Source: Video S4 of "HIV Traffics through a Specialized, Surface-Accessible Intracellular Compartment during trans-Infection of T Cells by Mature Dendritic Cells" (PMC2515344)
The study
The authors use fluorescence microscopy to follow HIV particles in human dendritic cells during virus uptake and during trans-infection, in which dendritic cells pass intact virus to CD4 T cells without first becoming infected.

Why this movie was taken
It is one of the live recordings of dendritic cell–T cell contacts. Mature (LPS-treated) monocyte-derived dendritic cells were incubated with labelled HIV for 1 h at 37°C, washed and plated on a glass coverslip dish; Jurkat LTR-GFP T cells were then added. T cells show low, diffuse green (GFP); the dendritic cell has no label of its own and is seen in transmitted light. The virus carries GFP-Vpr (green, viral core) and S15-RFP (red, viral membrane; expected to be lost once a particle fuses with a T cell); overlap looks yellow. Single panel: transmitted light merged with fluorescence, rendered as whole-cell volume projections. One image every 2 min, started just after a contact was identified; printed clock 0 to 32, taken as minutes. Arrows are the authors' marks on virus signal. No scale is given.

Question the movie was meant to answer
How does the virus signal in the dendritic cell behave, in position and shape, during contact with a T cell, and does any of it enter the T cell?

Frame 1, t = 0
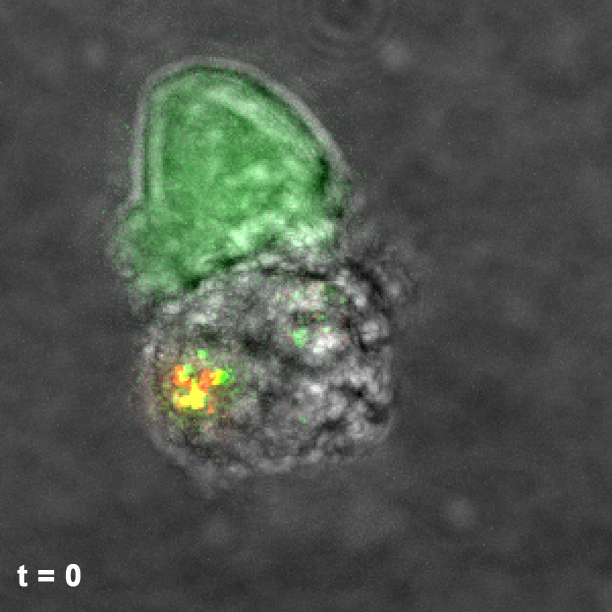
A mature dendritic cell is holding HIV it took up earlier while a Jurkat T cell presses against it along a broad front, the arrangement through which trans-infection can occur. The T cell is identified by its diffuse, low LTR-GFP; its rounded far end and wide, irregular base suggest it has already spread on its partner. The unlabelled dendritic cell is granular and ruffled. In other work, LPS-matured dendritic cells gather intact virions into a CD81-rich, pocket-like compartment that stays connected to the surface, and during T-cell contact this virus can move to the junction, forming an infectious synapse (PMC3185725).

Here most virus sits in one compact, lobed cluster on the dendritic cell's flank, roughly midway between the T-cell junction and the opposite pole, so the store is not yet polarized to the contact. GFP-Vpr and S15-RFP overlap over much of it, consistent with many particles keeping core and membrane together; the single-label spots may be incompletely labelled particles, or particles that moved between colour exposures. A fainter patch, mainly GFP-Vpr, lies nearer the junction. No distinct virus spot is evident in the T cell, though its own GFP could mask a dim core, and the projection hides depth. The test is whether the cluster moves, changes shape or releases particles across the junction.

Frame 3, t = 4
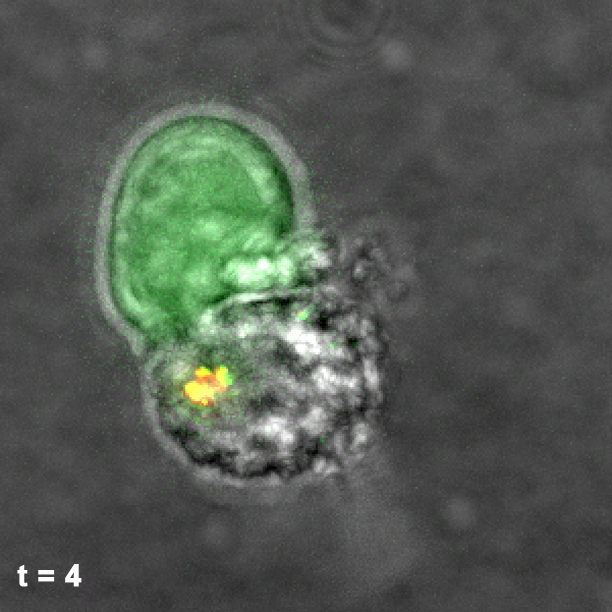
The T cell is remodelling and shifting its grip on the dendritic cell, and so far this does more than virus movement to bring it closer to the virus store. Its ragged skirt smooths within the first two minutes; it then changes from a blunt dome to a tilted oval and slides toward the flank holding the cluster, its lower edge reaching just above it. The distance between the T cell's centre and the store falls by about a quarter, nearly all of it through T-cell movement. Actin-driven crawling over a still-adherent contact probably explains this. The bright granular strip at its base is transmitted-light texture, perhaps folded or overlapping membrane, not virus.

The main cluster barely travels. It briefly extends toward the junction at t = 2, then is compact again, so this is not yet sustained polarization. GFP-Vpr and S15-RFP still largely overlap. The scattered spots change position and number between frames, suggesting small mobile particles or carriers; one lies near the junction at t = 4, but none is seen crossing.

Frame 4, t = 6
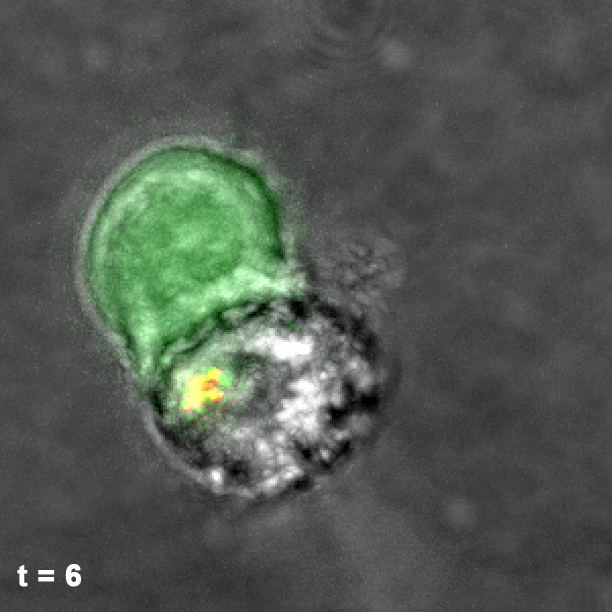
The T cell is tightening its hold, turning a partly folded attachment into a broad, continuous junction. Its base now fits the dendritic cell's curved surface like a shallow cup, and one edge has advanced down the flank beside the virus store. The bright, lumpy strip at its base has flattened into a smoother band, which fits the earlier idea of folded membrane. Adhesion through integrins such as LFA-1, with actin-driven spreading, probably underlies this. The dendritic cell also looks rounder, with a more clearly defined margin.

The virus cluster stays in nearly the same place, so the junction has come toward the virus more than the virus has moved toward it. Its lobes are rearranged, but it remains one cluster in which GFP-Vpr and S15-RFP largely overlap. The spot near the junction at t = 4 is no longer distinct; it may have moved, dimmed or become hidden in the projection. No distinct virus spot is visible in the T cell, so its disappearance is not evidence of transfer.

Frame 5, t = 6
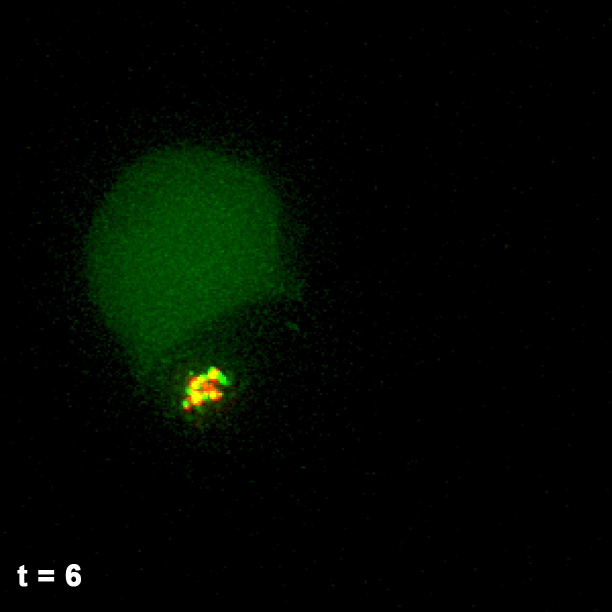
No time has passed: the clock still reads 6 and only the transmitted light has been removed, so the cells have not changed, but the virus store is easier to read. The dendritic cell's store resolves into several closely packed puncta, probably groups of virions in a lobed or multi-part compartment rather than one uniform mass. GFP-Vpr and S15-RFP overlap in most of them, as expected if many virions keep core and membrane together. A GFP-Vpr-rich punctum sits at one edge, but inside the dendritic cell's cluster it is not evidence of fusion with the T cell.

The T cell's GFP is smooth, with no distinct virus punctum and no bright band at its base, confirming that the band was transmitted-light texture. Its tapered edge ends close to the cluster, though a dim gap remains between them. A very faint GFP-only speck lies on the dendritic side near the junction's other end; it could be a weakly labelled particle, and I cannot link it to the t = 4 spot.

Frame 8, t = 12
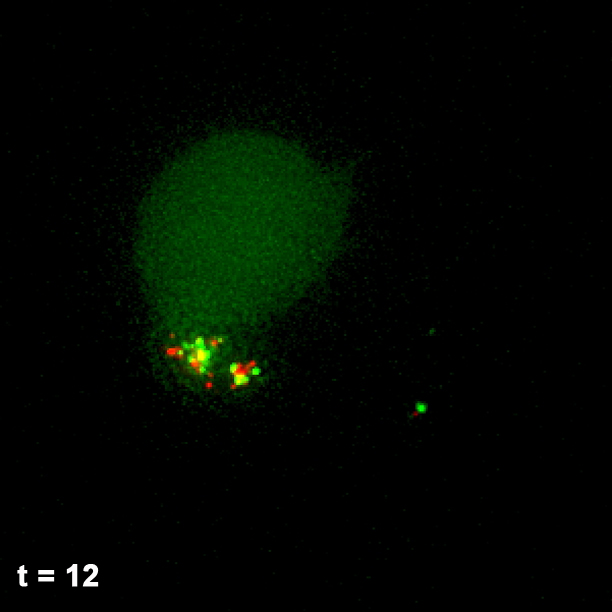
The virus store has broken into two groups, and part of it now lies against the T cell. The split is abrupt: by t = 8 the single cluster has become two, the larger at the T cell's tapered edge and the smaller about a third of a T-cell width along the base. Both persist to t = 12, while their spacing widens and then narrows and small satellite puncta come and go. A multi-part compartment may be being pulled apart by cytoskeletal forces or by membrane deformation at the contact; lobes once stacked in depth could also look separate after the cell turns. The dendritic cell's outline is not shown here, so its share in this is a guess.

The T cell also reshapes: the shallow cup at its base is lost, and by t = 12 its body narrows toward the nearer group, so the broad junction described earlier was not stable.

GFP-Vpr and S15-RFP overlap less, but RFP-only and GFP-only spots both appear, so motion between exposures is likelier than fusion. The nearer group overlaps the T cell's faint GFP margin, but out-of-focus glare around the virus and projection mean this does not show contact with T-cell cytoplasm. A distant GFP-bright spot at t = 12, with a small RFP spot beside it, has no traceable origin.

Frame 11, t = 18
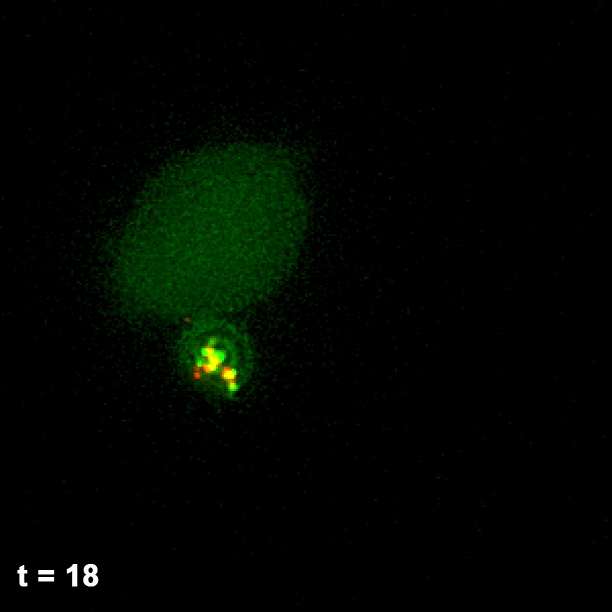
The divided virus store gathers back together beside the T cell. The two groups close up abruptly by t = 14, then hold almost the same place, forming a larger lobe with a short, bending tail. A reversible split suggests linked parts of one compartment, or neighbouring compartments drawn together by the cytoskeleton, although a turn in depth could also bring two lobes into line. GFP-Vpr and S15-RFP overlap more as the store settles, which supports motion between exposures, rather than fusion, as the cause of the earlier colour separation.

The T cell withdraws its narrowed base, rounds up and then tilts, with its edge just above the store. The dendritic cell is not visible, so whether the store still lies in its main body cannot be read here. The store's faint halo has concentric rings, probably out-of-focus glare rather than T-cell GFP reaching around it.

An RFP-rich speck lies at the T cell's margin at t = 16 and 18, but this is not the GFP-only signal expected after fusion. The distant GFP spot shifts, then disappears by t = 16, its fate unknown. No entry is evident.

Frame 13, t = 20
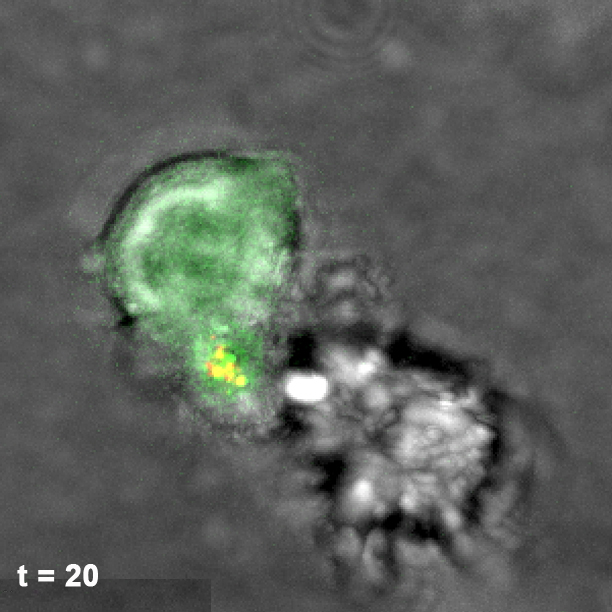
The virus store now sits in the narrow zone between the two cells, outside the dendritic cell's granular main body. With cell outlines visible again, the broad contact of t = 6 has become a narrow bridge: a faint, ruffled lobe under the T cell's tapered end holds the store, with the dendritic cell body off to one side. The lobe is probably a thin dendritic cell extension carrying its virus compartment, but it could be a fragment left on the T cell or the T cell's own trailing edge with virus on it. The move from body to lobe happened while the dendritic cell was out of view, so its timing is unknown.

Since t = 18 the T cell has changed from a tilted oval to a teardrop pointing at the store, whose bending tail has shortened to one punctum. An RFP-rich speck lies nearer the store than the one at the T cell's margin at t = 18; if it is the same particle, it moved toward the store, not into the T cell. GFP-Vpr and S15-RFP still largely overlap, so nothing indicates fusion. The intense oval on the dendritic cell's edge is refractile, with no fluorescence, so it is not virus.

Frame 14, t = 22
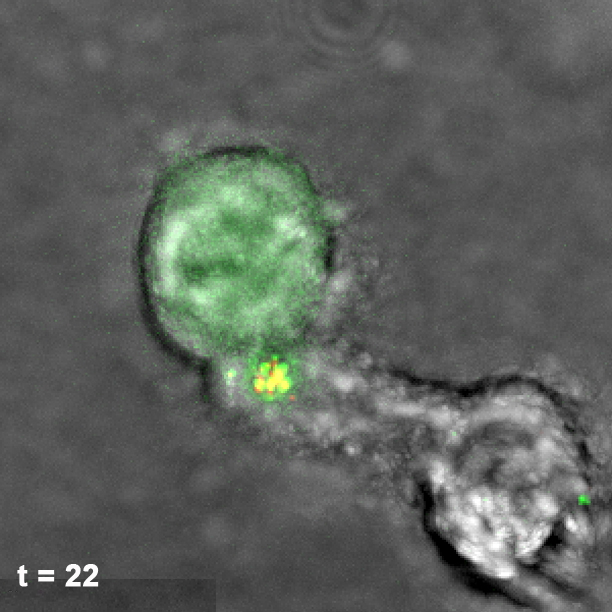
The dendritic cell's body pulls away from the T cell but stays tethered by a broad, granular extension, and the virus store remains at the T-cell end. The distance between the two cell bodies grows by about a quarter in two minutes. The extension runs without an obvious break from the cell body to the lobe holding the store, which favours my t = 20 reading of a dendritic cell process over a detached fragment. Part of the bridge may simply have come into focus, and the lobe's outer edge still meets the T cell's outline, so a T-cell trailing edge is not excluded. Adhesion at the contact probably anchors the process while actomyosin moves the body.

The T cell rounds up from its teardrop shape. It and the store both shift a little the same way as the dendritic cell body, which could be a pull through the tether or slight stage drift. The store becomes a compact rosette just outside the T cell's GFP-filled body, with GFP-Vpr and S15-RFP still largely overlapping. A small punctum beside it in the lobe carries both labels, so it looks unfused; a GFP-only one sits on the dendritic cell's far side, away from the T cell. Neither shows entry.

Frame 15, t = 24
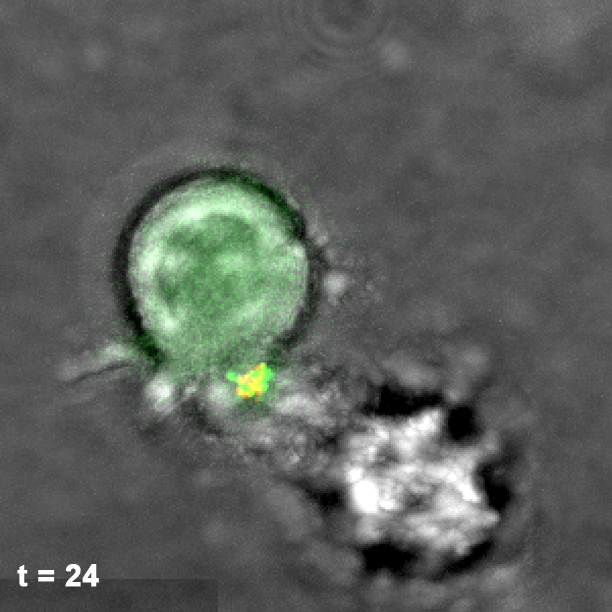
The dendritic cell reverses its withdrawal: its body contracts into a jagged, highly refractile mass and moves back toward the T cell, shortening the granular bridge between them. My t = 22 picture of a body pulling away therefore described a brief excursion, not the start of separation. Actomyosin contraction against a contact that still holds probably drives the recoil, although some of the stronger contrast may come from rounding or a focus change.

The T cell becomes nearly circular but keeps a flattened base on the lobe. A thin process now projects from that junction, and its owner is unclear. The virus store shifts by about as much as the T cell, far less than the dendritic cell body, so it appears anchored at the contact.

The rosette compacts against the T cell's base, with GFP-Vpr and S15-RFP still mostly overlapping. Its GFP-rich fringe could reflect motion between exposures, and no separate punctum appears in the T cell. The distant GFP spot is gone, its fate unknown.

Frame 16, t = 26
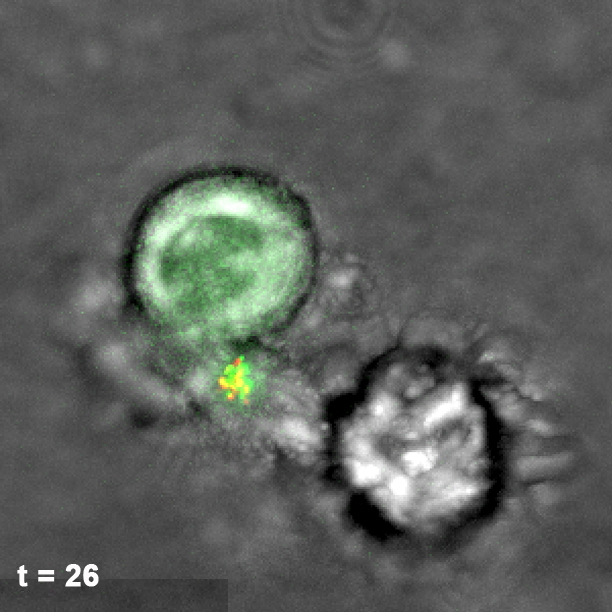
The dendritic cell keeps contracting its body, from a jagged mass into a compact, smoother-edged oval that moves slightly closer to the T cell, while folds and finger-like processes extend from its far side. Actomyosin rounding with continued membrane ruffling probably explains this, although focus may sharpen the dark rim. The granular bridge persists, and blurred folds now curve from the lobe around the T cell's flank where the thin process was. They look continuous with the lobe, so a dendritic cell veil partly embracing its partner is likely, but not proven.

The T cell stays round but lifts its base slightly off the virus, leaving a narrow gap. The store loosens into separate puncta and shifts toward the folds while the T cell shifts a little the other way, so my t = 24 idea of firm anchoring at the contact is weakened; the store probably moves with the lobe. GFP-Vpr and S15-RFP overlap at its core, with single-label spots of both kinds at its edges, and no distinct punctum is seen in the T cell.

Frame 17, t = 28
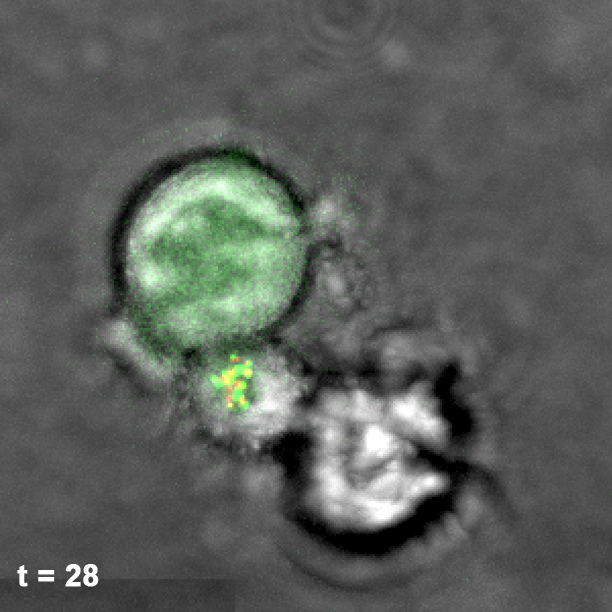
The dendritic cell draws its body up against the lobe that carries the virus, so the granular bridge is now very short. The body moves several times farther than the T cell or the store, which fits continued actomyosin contraction pulling it toward a process still held at the contact. Its smooth oval outline does not last: a deep cleft opens on the far side, most of the finger-like processes there are lost and a broad, thin fold appears, so my t = 26 rounding was only a passing shape.

The lobe gathers into a compact, granular knob that abuts both the T cell's base and the dendritic cell body, strengthening the case for a dendritic cell process. Ruffled membrane lies along both T-cell flanks, probably a partial embrace.

The store stays put within the knob but spreads into more distinct puncta, some reaching toward the T cell's base. GFP-Vpr and S15-RFP still share the cluster but coincide less, punctum by punctum, than at t = 26, as they did during the t = 8 to 12 split; motion between exposures could explain both. No distinct punctum is visible inside the T cell.

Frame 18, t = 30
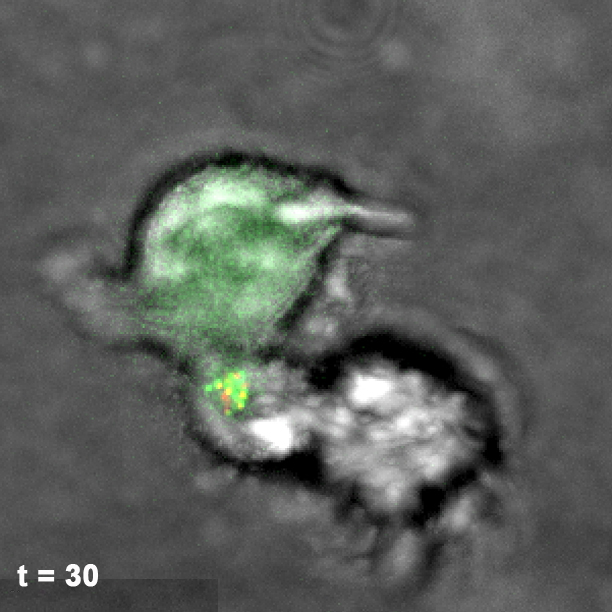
The T cell abruptly gives up its round shape and narrows toward the virus-bearing lobe, so the contact is being actively remodelled rather than released. A straight, stiff-looking process now juts from its shoulder and a broad ruffled sheet spreads from the opposite flank. Actin-driven protrusion and tension at adhesions probably shape both. Faint LTR-GFP runs into the base of the process, which suggests the T cell made it; its outer part and the outer sheet show no clear GFP, so the sheet could be dendritic cell membrane.

The dendritic cell closes its cleft, becomes irregular again and joins the lobe through a thick granular neck, further supporting a dendritic cell process. However, the lobe's outer margin also runs smoothly into the T cell's base, so its ownership is still unproven.

The virus store compacts and shifts slightly away from the T cell. The puncta reaching toward the T cell at t = 28 have drawn back, so they were not the start of transfer. GFP-Vpr looks more dominant because S15-RFP has faded gradually throughout the recording. A steady loss, with the T cell's own GFP dimming too, fits photobleaching better than a burst of fusion. No distinct punctum appears inside the T cell.

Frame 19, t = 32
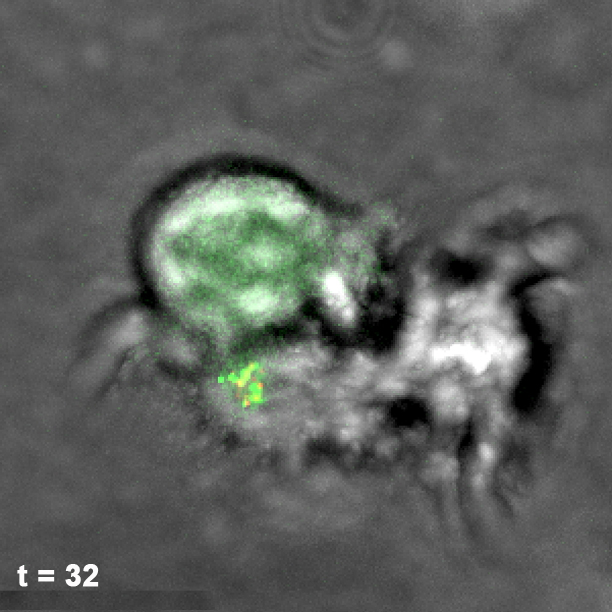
The dendritic cell switches from contraction to spreading. Its compact body flattens and swings around toward the T cell's flank: it moves farther from the virus store but no farther from the T cell's centre. Meanwhile the neck and virus-bearing lobe open into one broad granular sheet, with long processes on the far side. Actomyosin relaxation and renewed actin-driven protrusion probably underlie this. The sheet runs from the body to the virus as the T cell draws back most of its base, the strongest support yet for a dendritic cell process, though overlap in projection remains possible.

The T cell rounds up again and its straight process is gone, perhaps folded into the short refractile rod on that flank. Faint GFP in the granular bulge there suggests a T-cell protrusion.

The virus store stretches into an angular, branched cluster and moves with the T cell, keeping its place under the T cell's base. S15-RFP has faded further relative to GFP-Vpr, continuing the gradual trend seen at t = 30, so bleaching remains likelier than fusion, although some membrane-marker loss cannot be excluded. By 32 min the store has reached the contact and repeatedly changed shape, but no entry is visible; dim single cores could be missed.

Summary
A mature dendritic cell can store captured HIV intact and present it to a T cell at a contact; this movie shows the store reaching that contact but no visible handover. At 0 min, most virus forms one cluster on the dendritic cell's flank, away from the broad junction. By 4–6 min the T cell slides toward that flank, while the cluster barely moves. By 8 min the store splits in two, with the larger part against the T cell, and it regroups by 14 min. At 20 min, when outlines are visible again, it sits in a lobe between the cells, probably a dendritic cell process, with the main cell body off to one side. The body retracts at 22 min, returns and contracts by 24–28 min, then by 32 min swings around toward the T cell's flank and spreads as a broad granular sheet connecting it to the lobe. Actomyosin contraction and adhesion probably drive these changes. GFP-Vpr and S15-RFP stay in the same cluster, as expected for mostly unfused particles, though they coincide less at 8–12 and 28–32 min and RFP fades throughout.

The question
The movie answers partly. The virus signal is clearly dynamic: compact at 0–6 min, divided at 8–12, regrouped from 14, then repeatedly loosening and compacting beside the T cell until 32. It lies next to the T cell from 8 min, with the contact clearest at 20 and 26 min, but much of that change comes from the two cells moving around it. Entry is not seen: no distinct punctum or GFP-only core can be placed inside the T cell, and the puncta reaching toward it at 28 min draw back by 30. A spot of moderate brightness should stand out against the T cell's GFP in most frames, but a dim core would not; projection also removes depth and 2-min sampling misses fast events, so transfer is not excluded.

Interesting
1. The virus store stays beside the T cell while the dendritic cell body moves far from it (0, 20, 32 min). Adhesion may hold a virus-bearing process at the contact, so polarization need not require long-range vesicle transport. The relative movement is clear; the mechanism and process ownership are uncertain. In other work, T cells may extend protrusions into the virus pocket (PMC3185725), so the T cell could also be pulling. Separate membrane dyes for the two cells, with LFA-1/ICAM-1 blockade or actin and microtubule inhibitors, would test this.

2. The store is single at 6 min, two groups at 8–12 min, and rejoined by 14 min. This suggests linked or neighbouring subcompartments. I am fairly sure of the separation in projection, unsure of any connection; a turn of a two-lobed store in depth could look similar. Fast 3D imaging with CD81 and a surface-accessible dye, then correlative electron microscopy, could resolve it.

3. The store becomes increasingly GFP-dominated. S15-RFP falls smoothly relative to GFP-Vpr, to roughly half between 6 and 20 min and lower again by 32, while the T cell's own GFP also dims by about a third. Another movie from the study (Video S1) shows a similar decline over about an hour, so faster RFP bleaching is likeliest, with moderate confidence; membrane-marker loss or fusion in the dendritic cell is possible. Strong acidification is less likely, since it usually dims GFP more. Cell-free particle controls, fusion inhibitors and a pH-sensitive label would distinguish these.

